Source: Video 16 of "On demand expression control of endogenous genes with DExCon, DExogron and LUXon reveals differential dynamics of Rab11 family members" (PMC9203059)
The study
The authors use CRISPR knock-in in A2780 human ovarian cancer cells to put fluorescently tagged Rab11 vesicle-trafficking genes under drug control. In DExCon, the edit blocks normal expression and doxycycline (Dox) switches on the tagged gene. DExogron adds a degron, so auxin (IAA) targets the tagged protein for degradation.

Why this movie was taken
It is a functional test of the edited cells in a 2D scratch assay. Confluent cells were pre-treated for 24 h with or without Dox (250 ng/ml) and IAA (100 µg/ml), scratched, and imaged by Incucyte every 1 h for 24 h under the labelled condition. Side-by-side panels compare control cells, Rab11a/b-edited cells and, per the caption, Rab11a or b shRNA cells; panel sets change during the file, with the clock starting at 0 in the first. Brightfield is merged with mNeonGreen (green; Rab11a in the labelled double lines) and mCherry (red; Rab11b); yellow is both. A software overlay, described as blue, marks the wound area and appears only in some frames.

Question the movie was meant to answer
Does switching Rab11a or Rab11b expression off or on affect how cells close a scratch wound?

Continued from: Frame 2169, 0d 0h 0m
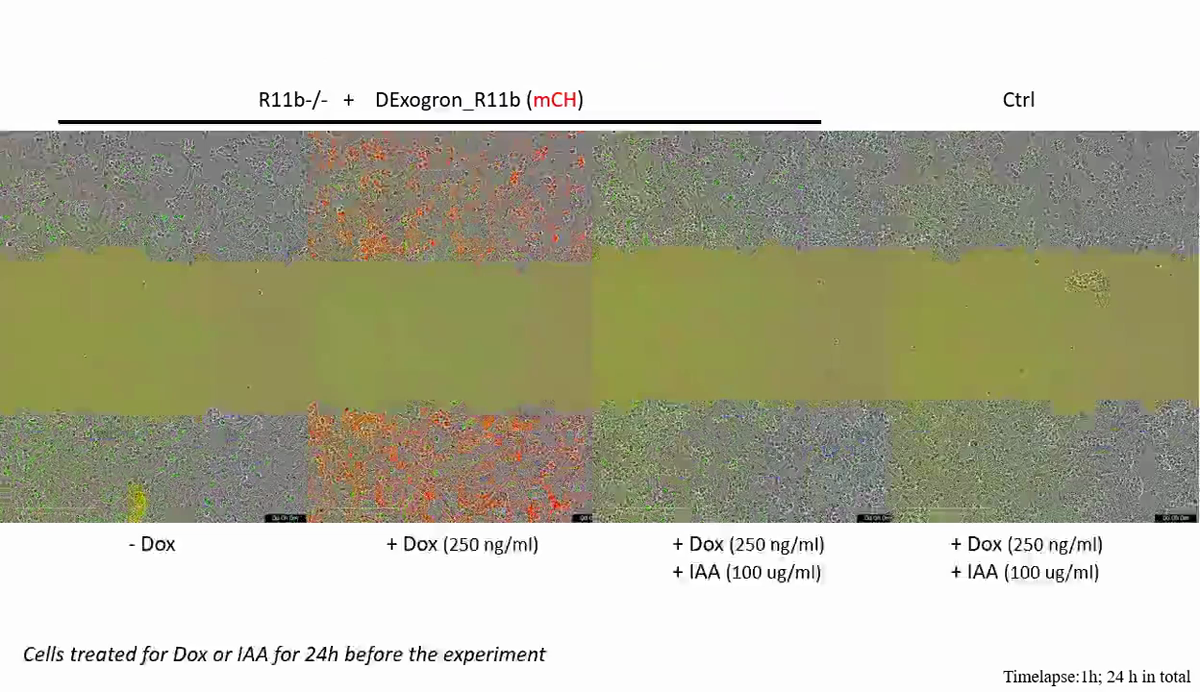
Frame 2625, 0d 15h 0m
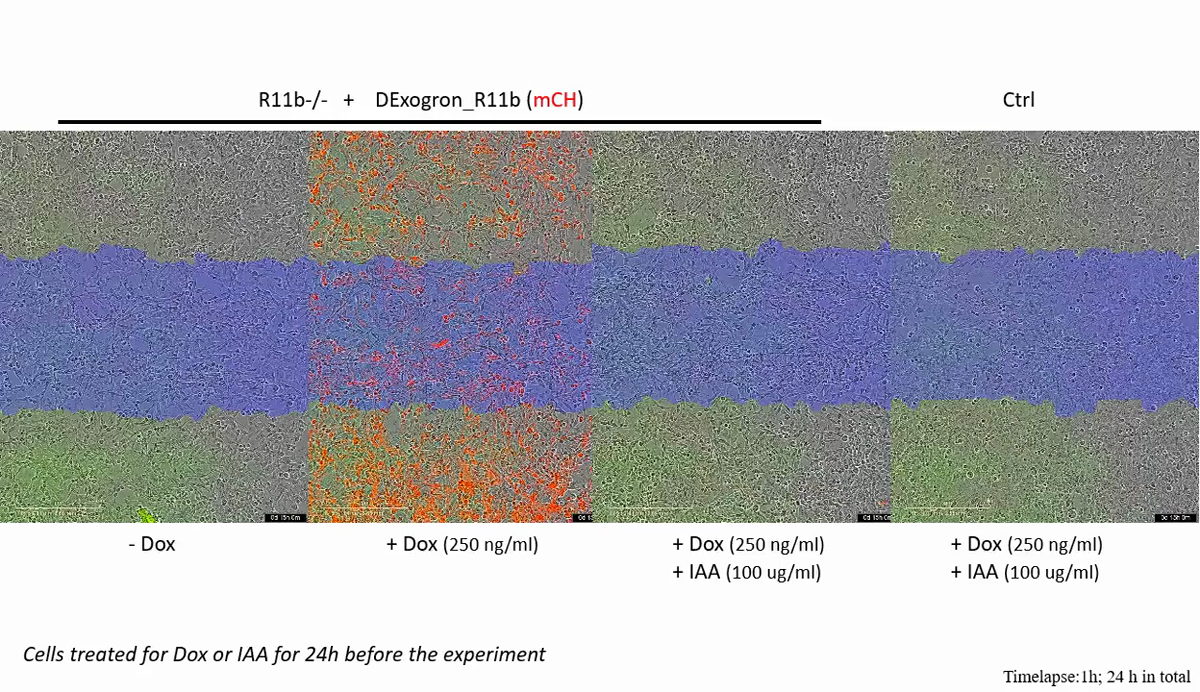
A2780 cells close all four wounds at much the same pace whether Rab11b is absent, induced or degraded, so Rab11b alone does not appear limiting for this crawling. Both edges are already advancing at 2 h and leave a narrow band by 5 h, then scattered, bridged gaps by about 7 h; by 8 h all are bridged across, with small cell-poor pockets filling by 10 h. Undosed cells retain a slightly wider pocket late on, but they began with the widest gap and the control keeps a pocket too, so this looks like local variation. Intact Rab11a probably sustains enough recycling, although these cells may simply need little Rab11b.

Cells given Dox alone carry mCherry-Rab11b into the healed strip, so expressing cells can migrate. Cells given Dox plus IAA show no clear mCherry throughout, consistent with continuing degradation.

The stranded control cells seem to have attached: the upper front joins them by 1 h, and that side is nearly closed by 7 h. From 10 to 15 h, elongated cells in all four populations pack the strip more tightly, probably by crawling and some division.

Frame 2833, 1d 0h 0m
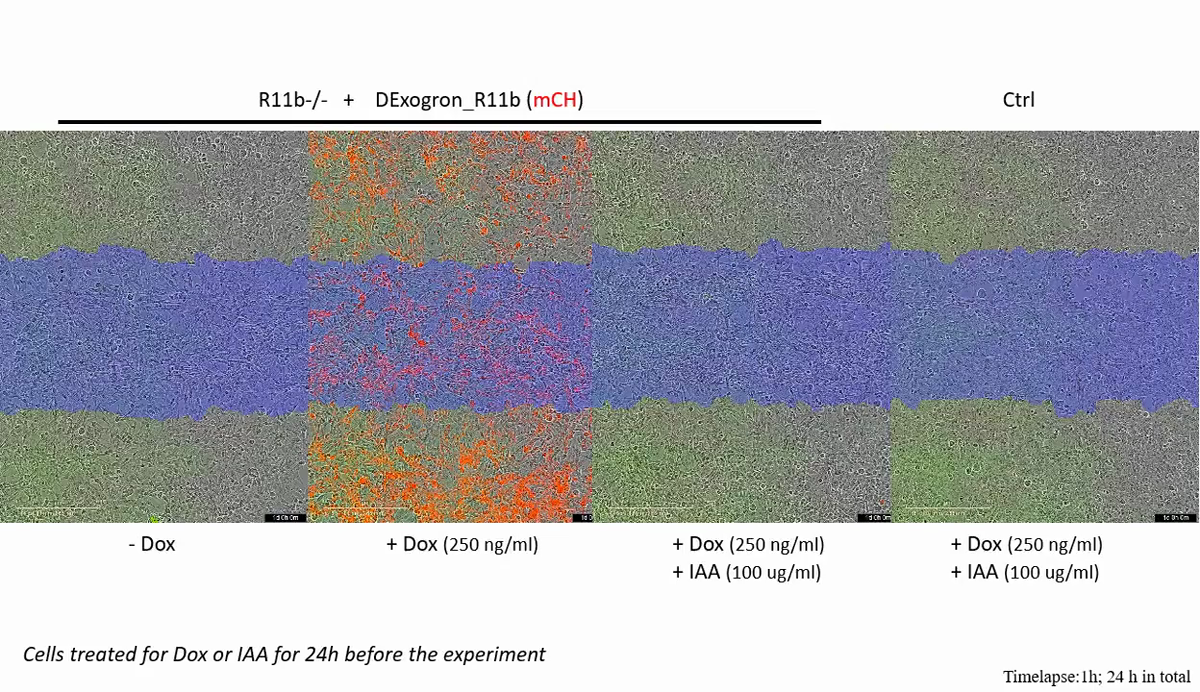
All four A2780 populations spend these nine hours crowding and rearranging within closed sheets. No gap reopens, so cells hold the new monolayer whether Rab11b is absent, induced or degraded, presumably with Rab11a still available. The healed strips become more finely and evenly packed, probably through continued crawling and some division.

The two switches also hold to the end. Cells given Dox alone keep strong mCherry-Rab11b, while those also given IAA still show none clearly, suggesting that degradation keeps pace with synthesis for the full day.

The mCherry-Rab11b mosaic rearranges but does not even out. Behind the lower edge, positive cells gather into coarser patches, perhaps dividing sisters that stay together or cells jostled into groups. In the strip, positive cells are finer, elongated and more widespread, and one bright cluster changes shape but barely travels. Cells just behind the upper edge remain mostly dim outside the overlay, so expression itself probably varies, although spread cells would also look fainter.

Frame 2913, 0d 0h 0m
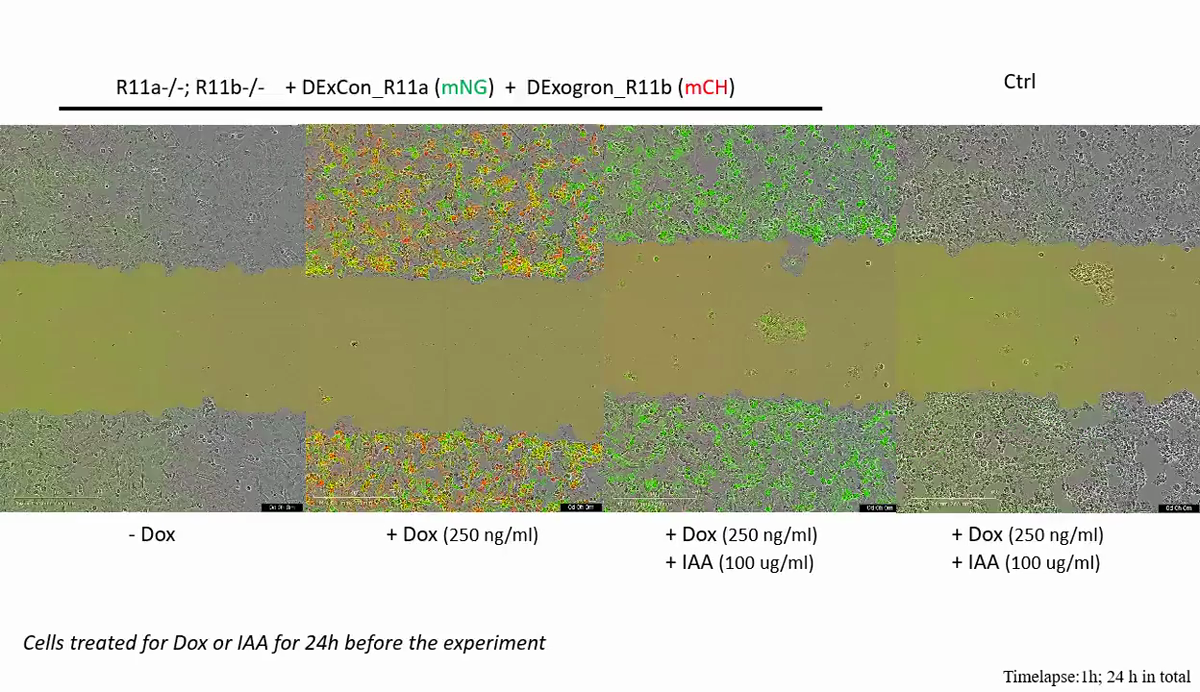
A2780 cells start a fifth panel set that separates the two Rab11s within one double-edited line: Dox induces both, but only Rab11b carries the degron. After pre-treatment, undosed cells show neither tag clearly, cells given Dox carry both in varying ratios, and cells given Dox plus IAA keep strong mNeonGreen-Rab11a without clear mCherry-Rab11b. Because Rab11a is still induced under IAA, Dox induction still works there, which strengthens the earlier reading that mCherry is lost by degradation. The set therefore compares neither, both and Rab11a alone, testing the compensation I suggested, though Rab11b alone is missing.

No front has advanced yet, and the four gaps are similarly wide, but the sheets behind them are not alike: undosed cells lie flatter and look sparser, with few of the rounded cells that crowd the others. Lower density can itself slow closure, so any lag must be read with care.

The control is not new. It is the same field, stranded patch included, as in the Rab11b-DExogron set, so the two sets share one control and were probably run together. A stranded cell patch also lies in the Dox-plus-IAA gap and could help local closure. Control cells leave bare patches behind the edge, so Rab11 overexpression is not needed for the patchiness I noted in the first experiment; seeding, attachment or the drugs could explain it.

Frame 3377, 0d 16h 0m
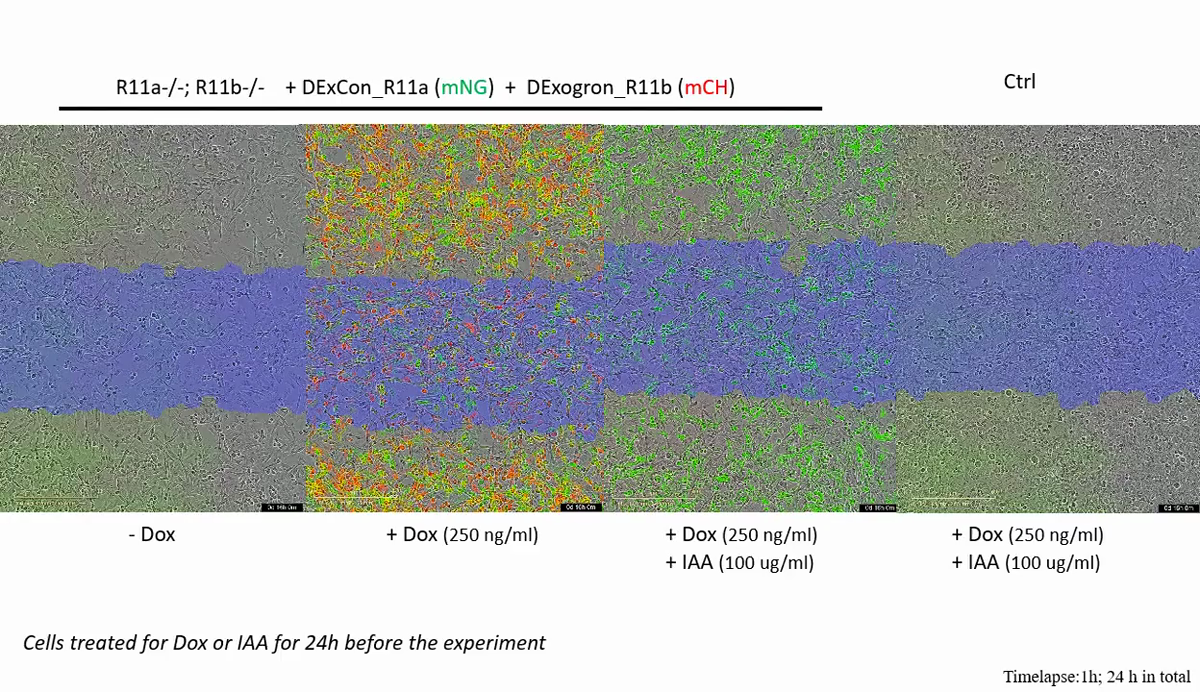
A2780 cells lacking both Rab11s lag visibly, while inducing both, or Rab11a alone, goes with faster closure. From similar starting gaps, undosed fronts already cover less ground by about 3 h, and from 1 to 5 h they gain only about two-thirds of the ground the others do. The other three wounds are closed by about 8 h, but undosed cells keep a ragged central gap then, isolated pockets at about 11 h, and close by 12 to 13 h.

This fits compensation, with Rab11a sustaining enough recycling when Rab11b is degraded; RAB11A and RAB11B act partly redundantly in dividing gut cells [PMC12003269]. It is also the first set in which undosed cells fall clearly behind the control from the start. Their flatter, sparser sheet is a rival explanation, since fewer cells push and spread, though losing both Rab11s might itself thin the sheet. Dox alone is a less likely cause, since it made a smaller difference in the single-edited lines, though an undosed control is still missing. Stranded cells form an island in the Dox-plus-IAA gap by 3 h and probably help there, but Dox-alone cells had no such help and closed equally early.

IAA-treated cells still show no clear mCherry-Rab11b. From 8 to 16 h, tagged, often elongated cells become more conspicuous in the Dox-alone strip, probably through crowding, further entry and some division.

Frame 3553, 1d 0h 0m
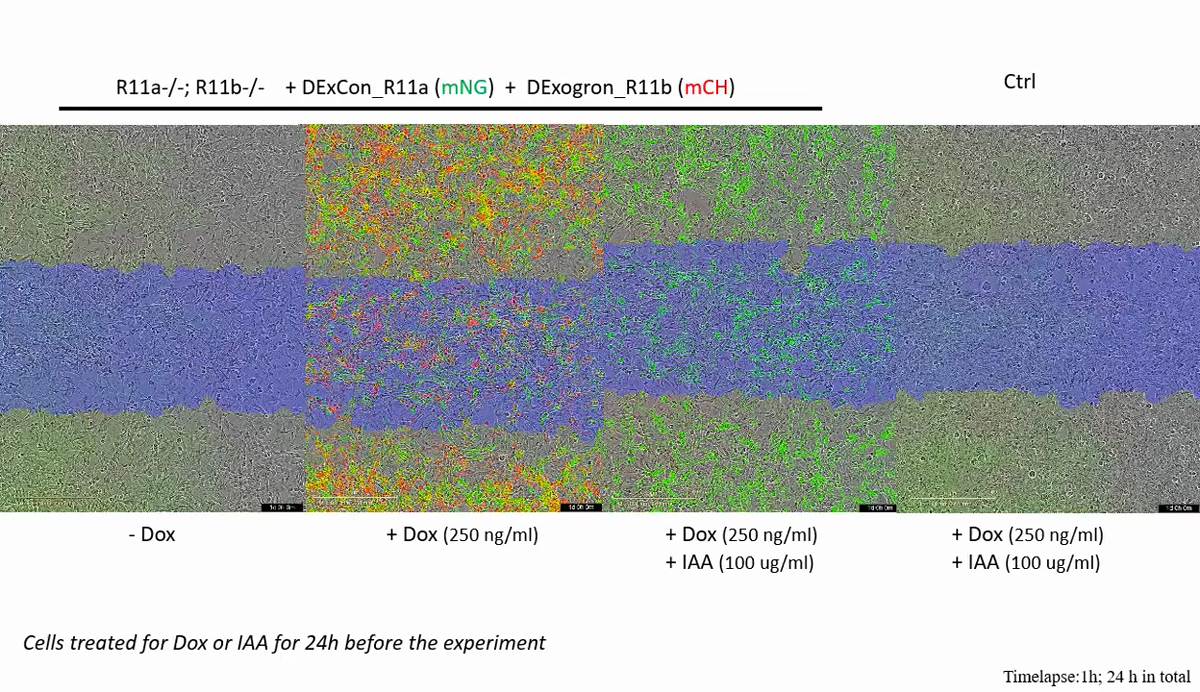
A2780 cells from all four conditions now remodel closed sheets, and undosed cells hold theirs without clear signal from either Rab11. No gap reopens, so whatever slowed the undosed cells leaves no visible opening at 24 h, at this resolution.

In cells given Dox alone, conspicuous rounded cells become fewer. Cells in the healed strip lie slightly more often along it than across it, but this bias is weak, was already present when the strip had newly closed, and does not strengthen here. Fronts that meet and can no longer advance may turn sideways, which the movie does not test. A smooth, apparently bare patch behind the upper edge largely fills in, and double-positive cells nearby gather into a compact cluster by about 20 h. Cells just behind both edges stay dim or become dimmer, perhaps through spreading, uneven expression or movement of tagged cells.

Cells given Dox plus IAA keep mNeonGreen-Rab11a, increasingly in coarser groups, with no clear mCherry-Rab11b. Selective degradation thus appears to last all day, leaving Rab11a to support the sheet.

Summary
A2780 cells heal a scratch by crawling from both cut edges and spreading, probably with some division, and Rab11 vesicle traffic is expected to return receptors and membrane to their fronts. The file holds five panel sets, each with its clock restarted, but only three control fields: the first and third sets share one, as do the fourth and fifth. In the first, undosed double-edited cells keep pace with the control until late and close by about 13 h, while Dox-treated cells move about a fifth faster and close by about 11 h. Rab11a-only cells close by about 9 h with or without Dox, and Rab11a- and Rab11b-shRNA cells by 10 h. Rab11b-DExogron cells close at about 8 h, with pockets filling by 10 h, whether Rab11b is absent, induced or degraded. In the last set, undosed double-edited cells advance at about two-thirds the pace of the others and close at 12 to 13 h, whereas cells with both Rab11s, or Rab11a alone, close by about 8 h. All populations then rearrange and crowd within closed sheets until 24 h. Dox-induced tags persist, and IAA keeps mCherry-Rab11b undetectable throughout.

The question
The movie answers this partly. Switching off Rab11a or Rab11b alone does not clearly slow closure against the controls. Losing both does not prevent closure and may delay it, and inducing both goes with faster closure. The strongest evidence is the fifth set from 3 to 12 h, where starting gaps match and Rab11a alone is enough after Rab11b degradation, although stranded cells probably helped. The undosed sheet there is flatter and sparser from the start, however, so density could explain part of the lag. In the first set undosed cells lag their Dox-treated partners but fall behind the control's pace only near the end, which could equally reflect a boost from Dox or excess Rab11. The endpoint frames look closed in every condition and cannot reveal rate. Single fields, shared controls, unequal early wounds, residual protein after shRNA, no Rab11b-alone condition and no undosed control in the fifth set limit the conclusion.

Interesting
Uniform Dox produces a lasting mosaic, with bright, dim and apparently negative neighbours and differing Rab11a-to-Rab11b ratios. Promoter silencing or variable induction could explain it. I am confident of the mosaic, not its cause. Sorting bright and dim cells, regrowing them and re-inducing would show whether the state is inherited.

The undosed double-edited sheet of the fifth set is visibly flatter and sparser than its neighbours before any front moves. Uneven seeding could explain it, or losing both Rab11s might slow growth, as double-null gut epithelium fails to proliferate enough to survive [PMC12003269]. I am confident of the difference, not its cause; the first set's undosed cells do not show it. Matching cell counts at scratching, and closing wounds with division blocked, would separate density from crawling.

Cells in the healed strips lie along the wound slightly more than across it, most clearly in the Rab11a-only set from about 10 h, with and without Dox. Collision may redirect crawling sideways. I am moderately sure of this weak alignment, less of the mechanism. Orientation and velocity maps of all cells, compared with an unwounded monolayer, would test it.

